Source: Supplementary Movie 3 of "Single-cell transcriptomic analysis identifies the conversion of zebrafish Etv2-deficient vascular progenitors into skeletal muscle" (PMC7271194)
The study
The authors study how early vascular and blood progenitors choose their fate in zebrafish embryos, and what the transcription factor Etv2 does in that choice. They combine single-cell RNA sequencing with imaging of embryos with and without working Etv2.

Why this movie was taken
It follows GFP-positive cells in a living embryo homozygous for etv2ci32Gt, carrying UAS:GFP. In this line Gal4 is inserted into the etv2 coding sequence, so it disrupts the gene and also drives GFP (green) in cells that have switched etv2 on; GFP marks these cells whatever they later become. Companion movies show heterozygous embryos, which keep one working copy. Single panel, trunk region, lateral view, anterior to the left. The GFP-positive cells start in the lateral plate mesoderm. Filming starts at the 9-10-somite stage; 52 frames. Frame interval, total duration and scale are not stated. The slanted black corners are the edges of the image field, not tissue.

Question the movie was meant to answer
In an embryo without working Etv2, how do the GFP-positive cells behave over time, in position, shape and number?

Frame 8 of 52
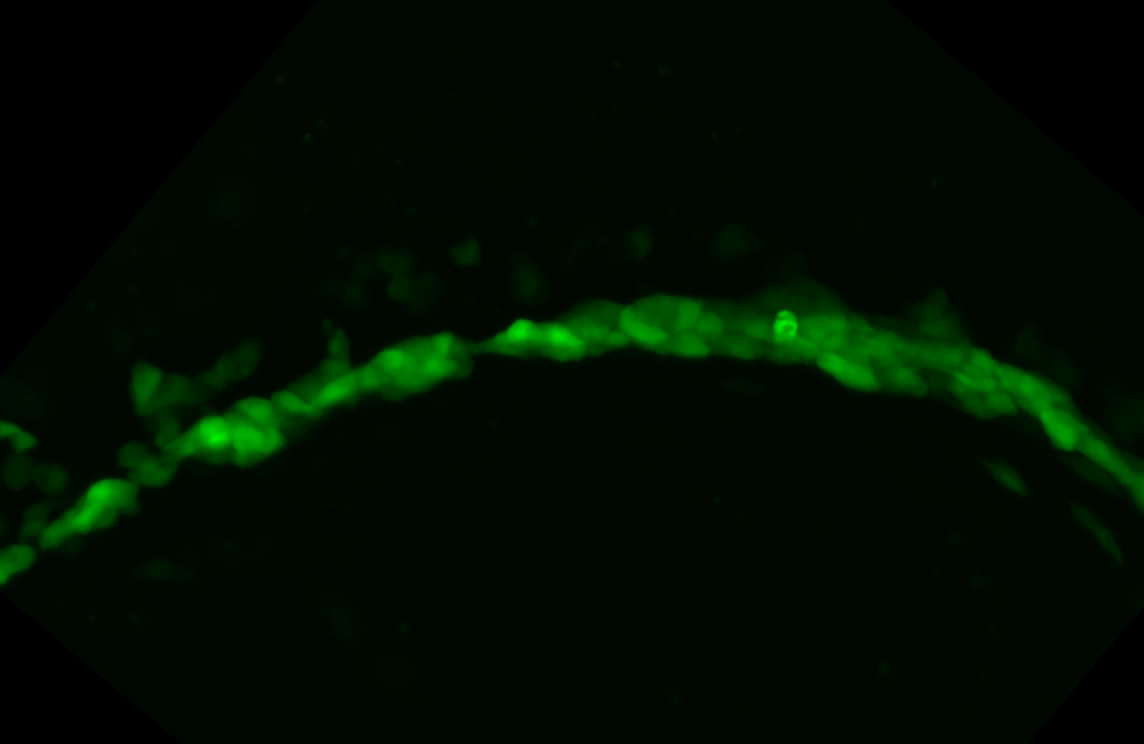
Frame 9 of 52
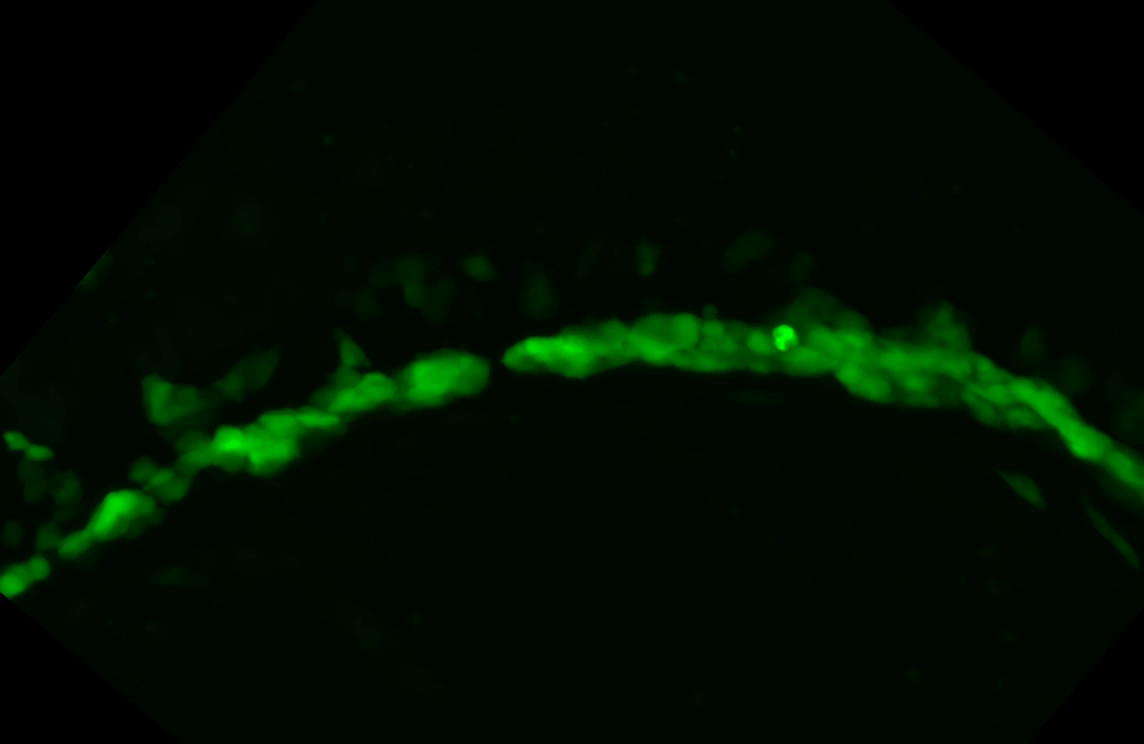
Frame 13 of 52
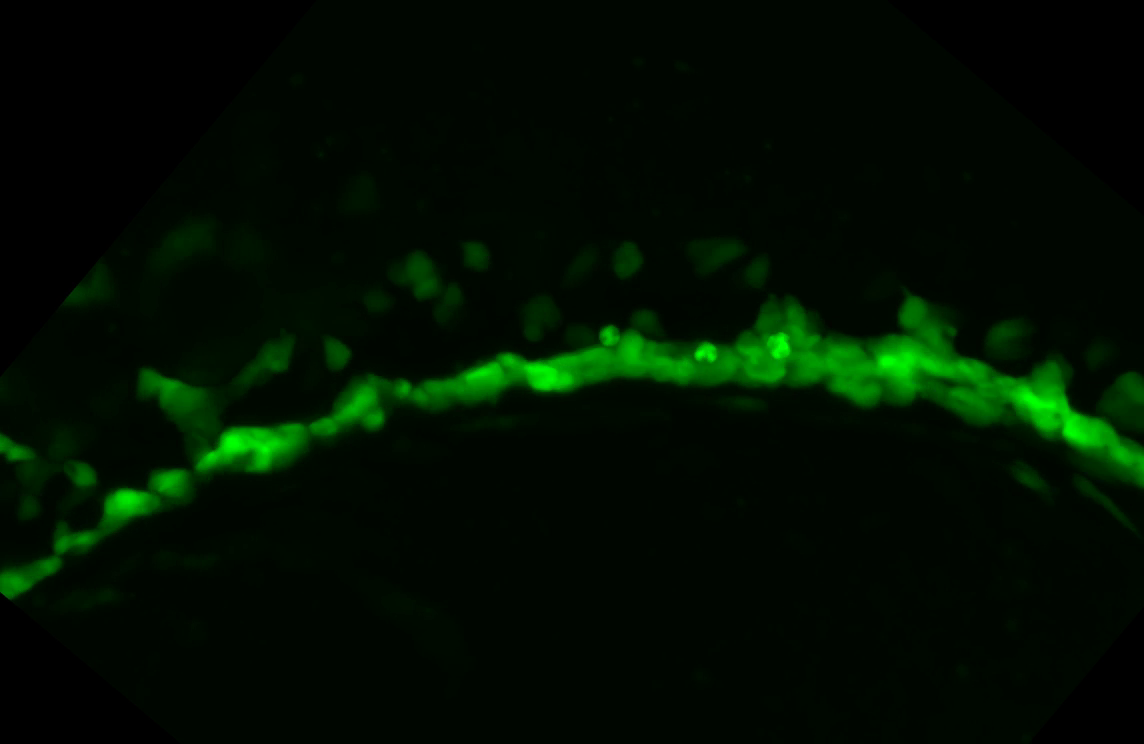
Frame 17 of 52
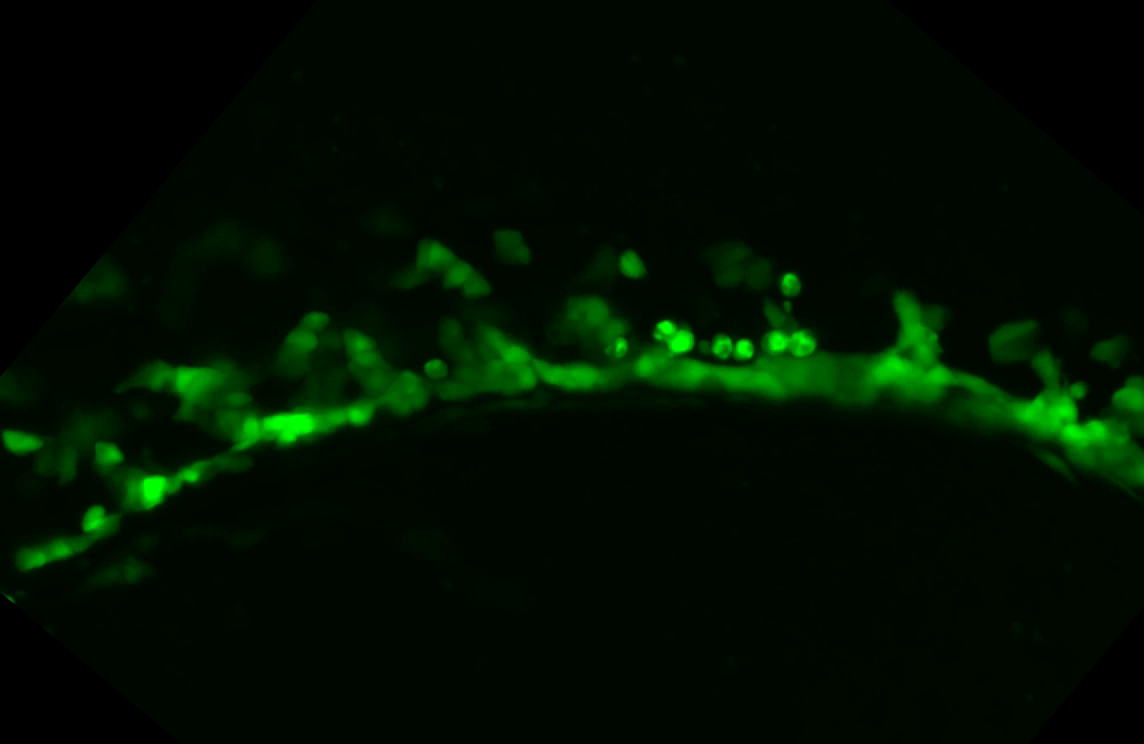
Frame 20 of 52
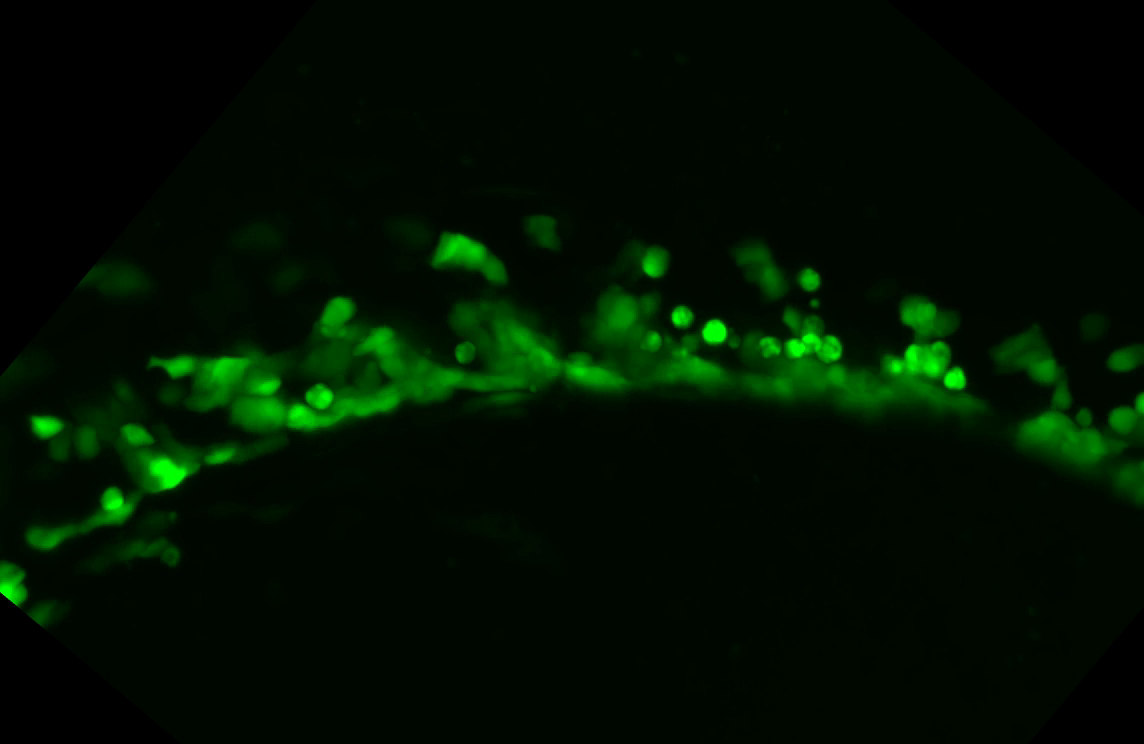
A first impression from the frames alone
Early, localised wave of condensation and fragmentation in the posterior stripe. Seen: a small bright body appears by frame 8, turns lumpy, and similar round bodies build up into a row along the dorsal edge by frame 17, then replace much of a posterior column by frames 20-24. The stripe beneath dims and thins. Inference: probable apoptosis, with the dose or duration of missing Etv2 hitting posterior cells first. Anterior fragmentation is mostly later, so death does not simply follow the usual anterior-to-posterior order of maturation. It may mark a posterior population that depends on Etv2 to survive.

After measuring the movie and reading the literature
Early dying cells cluster mid-to-rear in etv2 mutants
In one zebrafish embryo lacking Etv2, about nine bright round bodies that look like dying cells gather in the middle and rear of the blood-and-vessel-forming stripe when only about one is visible at the front, but the authors already label these bodies as dying cells, and some also occur in heterozygous siblings.

Two tests this claim needs are missing or unfavourable. No death marker was filmed. And my automatic count of round objects shows no posterior excess in this movie before frame 25 (anterior/mid/posterior 8.8/5.2/4.8 per frame at frames 17-20); it mixes in ordinary rounded cells and misses visible bodies, so what follows rests on counts by eye.

Trunk progenitors that switch on etv2 normally leave the lateral plate stripe and build the axial vessels. In this mutant, some visibly break up instead. One cell near x=780 of 1144 px turns bright and lumpy at frames 7-9 and is three or four lumps at frame 10. By frame 17 about eight or nine such bodies sit in a row on the dorsal edge, against about one in the anterior half. A column of whole cells further back becomes a bright cluster at frames 19-24, and cell groups further back still break up around frames 24-30. Thus 'posterior first' is too simple: 3 of 3 posterior sites appear front to back, while the anterior half lags.

The dimming of the stripe is weak evidence. Peak brightness dips by about a third around frames 17-20 and mostly recovers, while the stripe blurs and cells leave it. The darkening at frame 25 affects the whole image, with a similar step in Movie 1.

Fragmenting cells, clearest posteriorly at first, recur in the second mutant (1 of 1 opened). But 2 of 2 heterozygotes also have some: a few lumpy posterior bodies and an anterior fragmentation in Movie 1, and far-side fragments in Movie 2. By the automatic count the genotypes are not clearly separated.

Apoptosis is the best explanation, and the paper gives it. Fig. 4j marks bodies in this row as apoptotic, the text reports apoptosis, a putative pro-apoptotic cluster is larger in mutants, and authors report apoptotic-looking cells in heterozygotes. For these movies the call still rests on shape.

Only the unevenness along the body goes unmentioned in the passages I searched. It could be a real difference in survival, or follow from anterior cells leaving first (normal migration runs anterior to posterior; abstract only), or from depth and field edge. A separate posterior population that needs Etv2 to survive is not shown. Counting caspase-positive GFP cells along the axis in several mutants and siblings would settle it.

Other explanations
(a) Mitotic rounding: about 3% for most bodies; the one event followed makes 3-4 unequal lumps, and bodies persist without respreading as pairs. (b) Rounded blood cells: about 5% for the early row; smooth uniform spheres do appear ventrally late and may be blood, but early ones are lumpy or ringed. (c) Macrophages holding engulfed GFP debris: may explain some clusters and ring-shaped groups, downstream of death; untested; macrophages are reduced in mutants. (d) Gal4/GFP or light toxicity: about 10% as contributor; bodies occur in heterozygotes. The authors attribute these to partial Etv2 loss and saw none in etv2:GFP lines, but those are direct GFP reporters by name, so Gal4 toxicity is not excluded (inference). (e) View, focus or field-edge cause of the regional bias: about 30%; the stripe curves in depth, the field corner cuts the anterior edge and the posterior stripe blurs from frame 17; the bodies themselves are sharp. (f) Anterior cells leave the stripe first: not separable here from a true regional difference in survival.

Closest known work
Nearest: PMC7271194 (source, opened): same embryo and same bodies, labelled apoptotic. Left as new: only an uncounted-in-print axial unevenness, seen by eye. PMC3045372 (opened, passages; Fli+ etsrp+ hemato-vascular progenitors proliferate at the lateral plate mesoderm): from 8 somites trunk etsrp+ cells form an anterior medial and a posterior lateral group with distinct behaviour, and posterior trunk etsrp+ cells later disappear; same stage and axial distinction, but normal development and no death reported in the passages seen. PMC7719722 (opened, passages): tailbud-derived endothelial cells not needing Npas4l or Etsrp; an axial difference in Etv2 dependence, but another, later population and in the opposite direction. PMC8863375 (abstract opening only, not opened): angioblast migration normally runs anterior to posterior. PMC3223178 (weak cloche allele, searched inside): no match for apoptosis, TUNEL or cell death. Pham et al. 2007, cited by the authors for apoptosis on Etv2 inhibition: not opened.

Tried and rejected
1) Loose blob count: flagged ordinary rounded cells. 2) Ray-edge disc detector: no early posterior excess in Movie 3 and no clear genotype difference; counts dim ordinary cells and misses several visible bodies, so not decisive either way. 3) Texture/brightness filter: missed the frame 7-9 body and most of the row; its zeros are not evidence. 4) Stripe dimming as cell loss: transient, coincides with blur and migration; frame-25 drop is a global step. 5) Posterior-first wave: rejected in that form; onset is mid-posterior and further-posterior sites come later, 3 of 3 sites. 6) Bodies exclusive to mutants: rejected, 2 of 2 heterozygotes have some.

